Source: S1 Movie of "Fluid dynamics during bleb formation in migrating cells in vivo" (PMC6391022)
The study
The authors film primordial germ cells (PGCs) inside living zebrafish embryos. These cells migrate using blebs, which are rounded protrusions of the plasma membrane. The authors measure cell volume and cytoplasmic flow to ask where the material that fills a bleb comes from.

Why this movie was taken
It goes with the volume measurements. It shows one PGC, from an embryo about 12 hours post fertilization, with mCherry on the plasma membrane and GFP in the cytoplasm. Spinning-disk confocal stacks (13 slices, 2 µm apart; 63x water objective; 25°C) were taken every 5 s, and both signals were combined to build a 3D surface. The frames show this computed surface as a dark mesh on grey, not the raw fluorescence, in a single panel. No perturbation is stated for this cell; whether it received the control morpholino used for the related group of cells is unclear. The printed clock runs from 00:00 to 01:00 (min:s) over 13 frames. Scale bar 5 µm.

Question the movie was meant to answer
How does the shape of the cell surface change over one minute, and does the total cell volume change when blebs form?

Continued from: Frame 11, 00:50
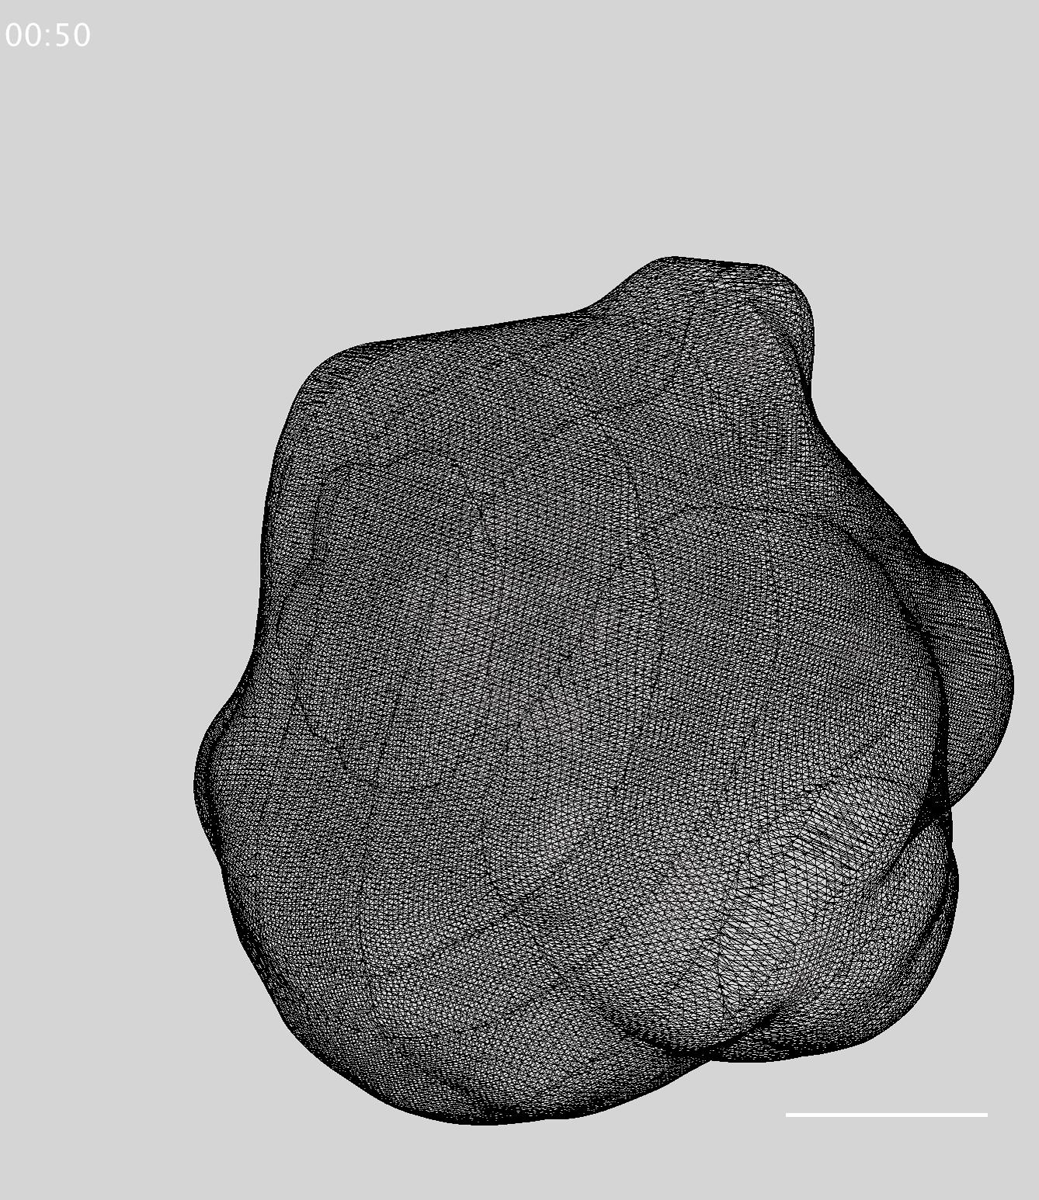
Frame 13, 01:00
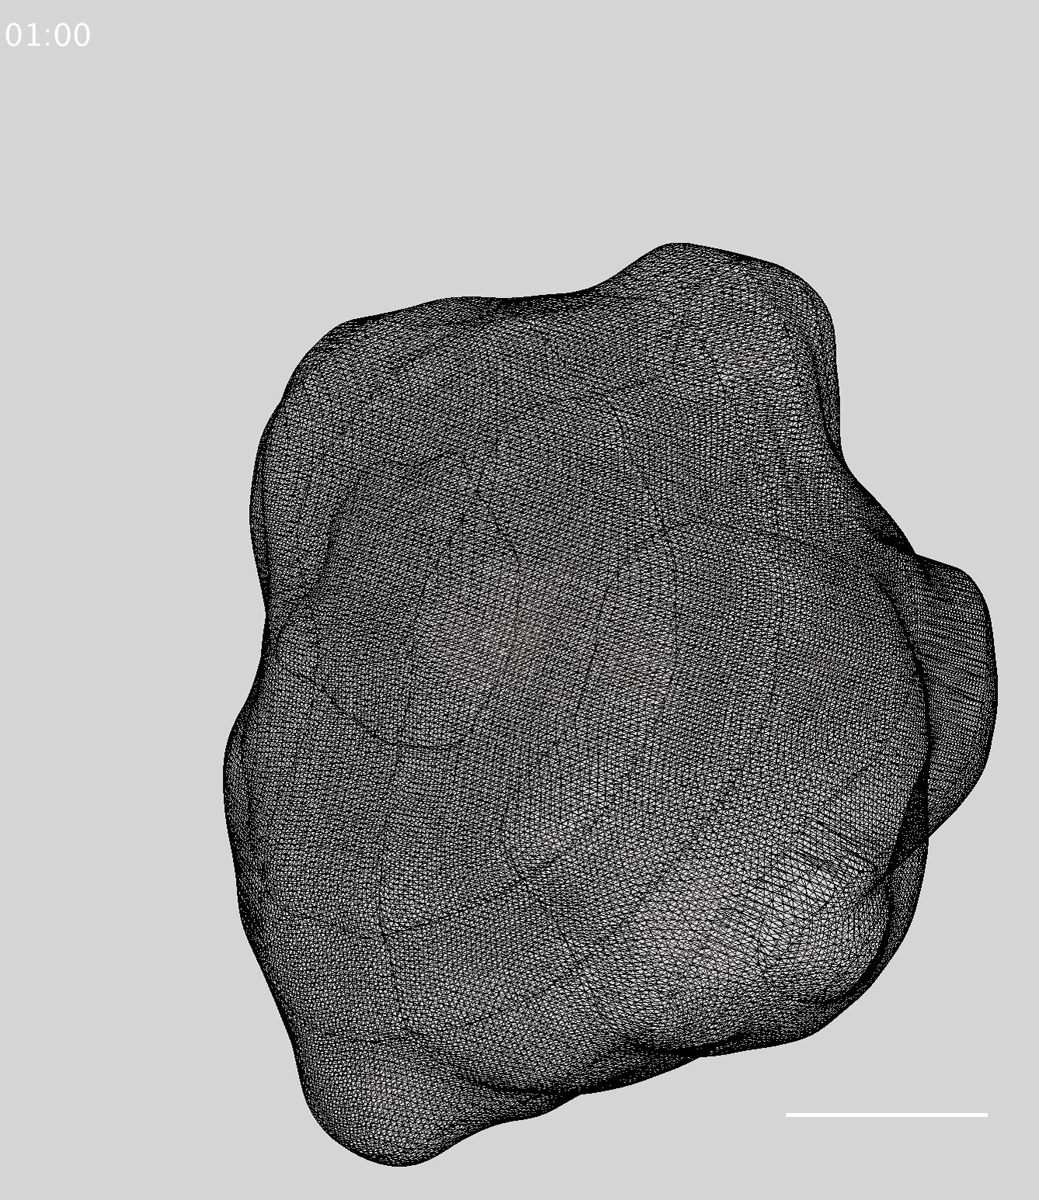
The cell has stopped expanding on its recently growing side and pushes out at the ends instead, with a fresh bulge at the lower end below the second bleb. This bulge, about 4-5 µm wide, starts as a blunt corner by 00:55 and protrudes about 1.4 µm by 01:00, mostly in the last 5 s, so it may still be inflating.

The corner bulge withdraws about 1 µm and its groove with the third bleb softens; the fourth bleb flattens and recedes about 0.4 µm, while the third bleb's rim roughly holds its place. The second bleb loses another 0.7 µm. Meanwhile the shoulder beside the first bleb's remnant rises about 0.8 µm, and the older lobe widens slightly, showing that sites that had been drawing in can expand again.

The outline narrows by about 1 µm while lengthening by a similar amount. Drift cannot do this; cortical contraction driving cytoplasm toward weaker sites probably can. The side-to-side shift has halted but hardly reversed: the centre of the outline moves back only about 0.25 µm. No stable leading front is evident. The minute is consistent with redistribution, but only measured volumes can exclude swelling.

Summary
A zebrafish primordial germ cell blebs when myosin contracts the cortex, pressurises the cytoplasm and pushes out membrane where the cortex detaches or breaks. Actin normally then rebuilds beneath the bleb. This movie shows shape only, so these mechanisms come from other work (PMC8260996). At 00:00 the cell already carried a broad lobe and smaller swellings. By 00:05 a large dome had inflated on one shoulder, and it had nearly stopped growing by 00:15 while the older lobe and opposite flank drew in and a broad raised area on the neighbouring face collapsed. A second bleb grew below it until 00:25, by which time the first was retracting. A third inflated largely along the viewing axis across the body (00:25–00:35), joined by a corner bulge (00:40) and a fourth bleb (00:45–00:50) as the first two shrank. By 01:00 the corner bulge and fourth bleb were receding while a new bulge formed at the lower end. No bleb became a lasting front within the minute.

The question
The movie answers the shape part clearly: the surface remodels every few seconds, with blebs expanding at some sites while others retract (00:05, 00:15, 00:35, 00:40, 01:00). After removing whole-cell shift, the outline changes by about 8% of its area per 5 s, against about 2% in the paper's one DN-ROK cell (S2 movie), so most of this is not surface-computation noise and probably needs contractility. It answers the volume part only partly. The first bleb's outline gain is matched by loss elsewhere (about 37 µm² each), which fits redistribution, although a sideways shift also pairs gains with losses. The outline then shrinks, ending about 18% smaller than at 00:00, so it shows no general swelling. This does not show volume loss either: the third bleb grows toward the viewer, and the barely blebbing DN-ROK cell's outline also shrinks, by about 14%. No volumes are printed, 2 µm slices blur the upper and lower faces, and one cell cannot exclude small water fluxes. Absolute sizes are approximate, since another rendering of apparently this cell (S3 movie) carries a scale bar that makes it over 30% longer. A cell depleted of Aqp1a and Aqp3a still forms large blebs (S4 movie), so these water channels are not obviously required. Constant volume is consistent with the movie, not proven by it.

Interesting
1. The second bleb rises as the first slows, and the third appears as the first retracts. Distant blebs may compete for one pressure source, though chance overlap is possible. Confidence is moderate. Cutting the cortex locally with a laser should slow or reverse existing blebs if they are coupled.

2. The third bleb, corner bulge and fourth bleb cluster on one side (00:35–00:50) yet remain separated by grooves. Cortical weakness may spread between surviving membrane anchors. Confidence is low to moderate, since surface smoothing affects grooves. Imaging actin and ezrin together, then altering ezrin activity, would test this.

3. The first bleb inflates mostly within 10 s but retracts over more than 20 s, and the favoured side changes. Slow retraction may reflect cortex rebuilding and pulling the membrane back, as is generally thought (PMC4632591). The changing sides may be an apolar, "tumbling" phase, in which these cells send protrusions in all directions without migrating (PMC8260996). However, the outline's centre ends about 3 µm farther from the older lobe, mainly because that end draws in about 5 µm while the lower end gains less than 2 µm, so slow repolarisation is also possible. Confidence is moderate for the timing, low for tumbling. Longer tracking with actin and myosin reporters, with and without Cxcl12a, would test both.

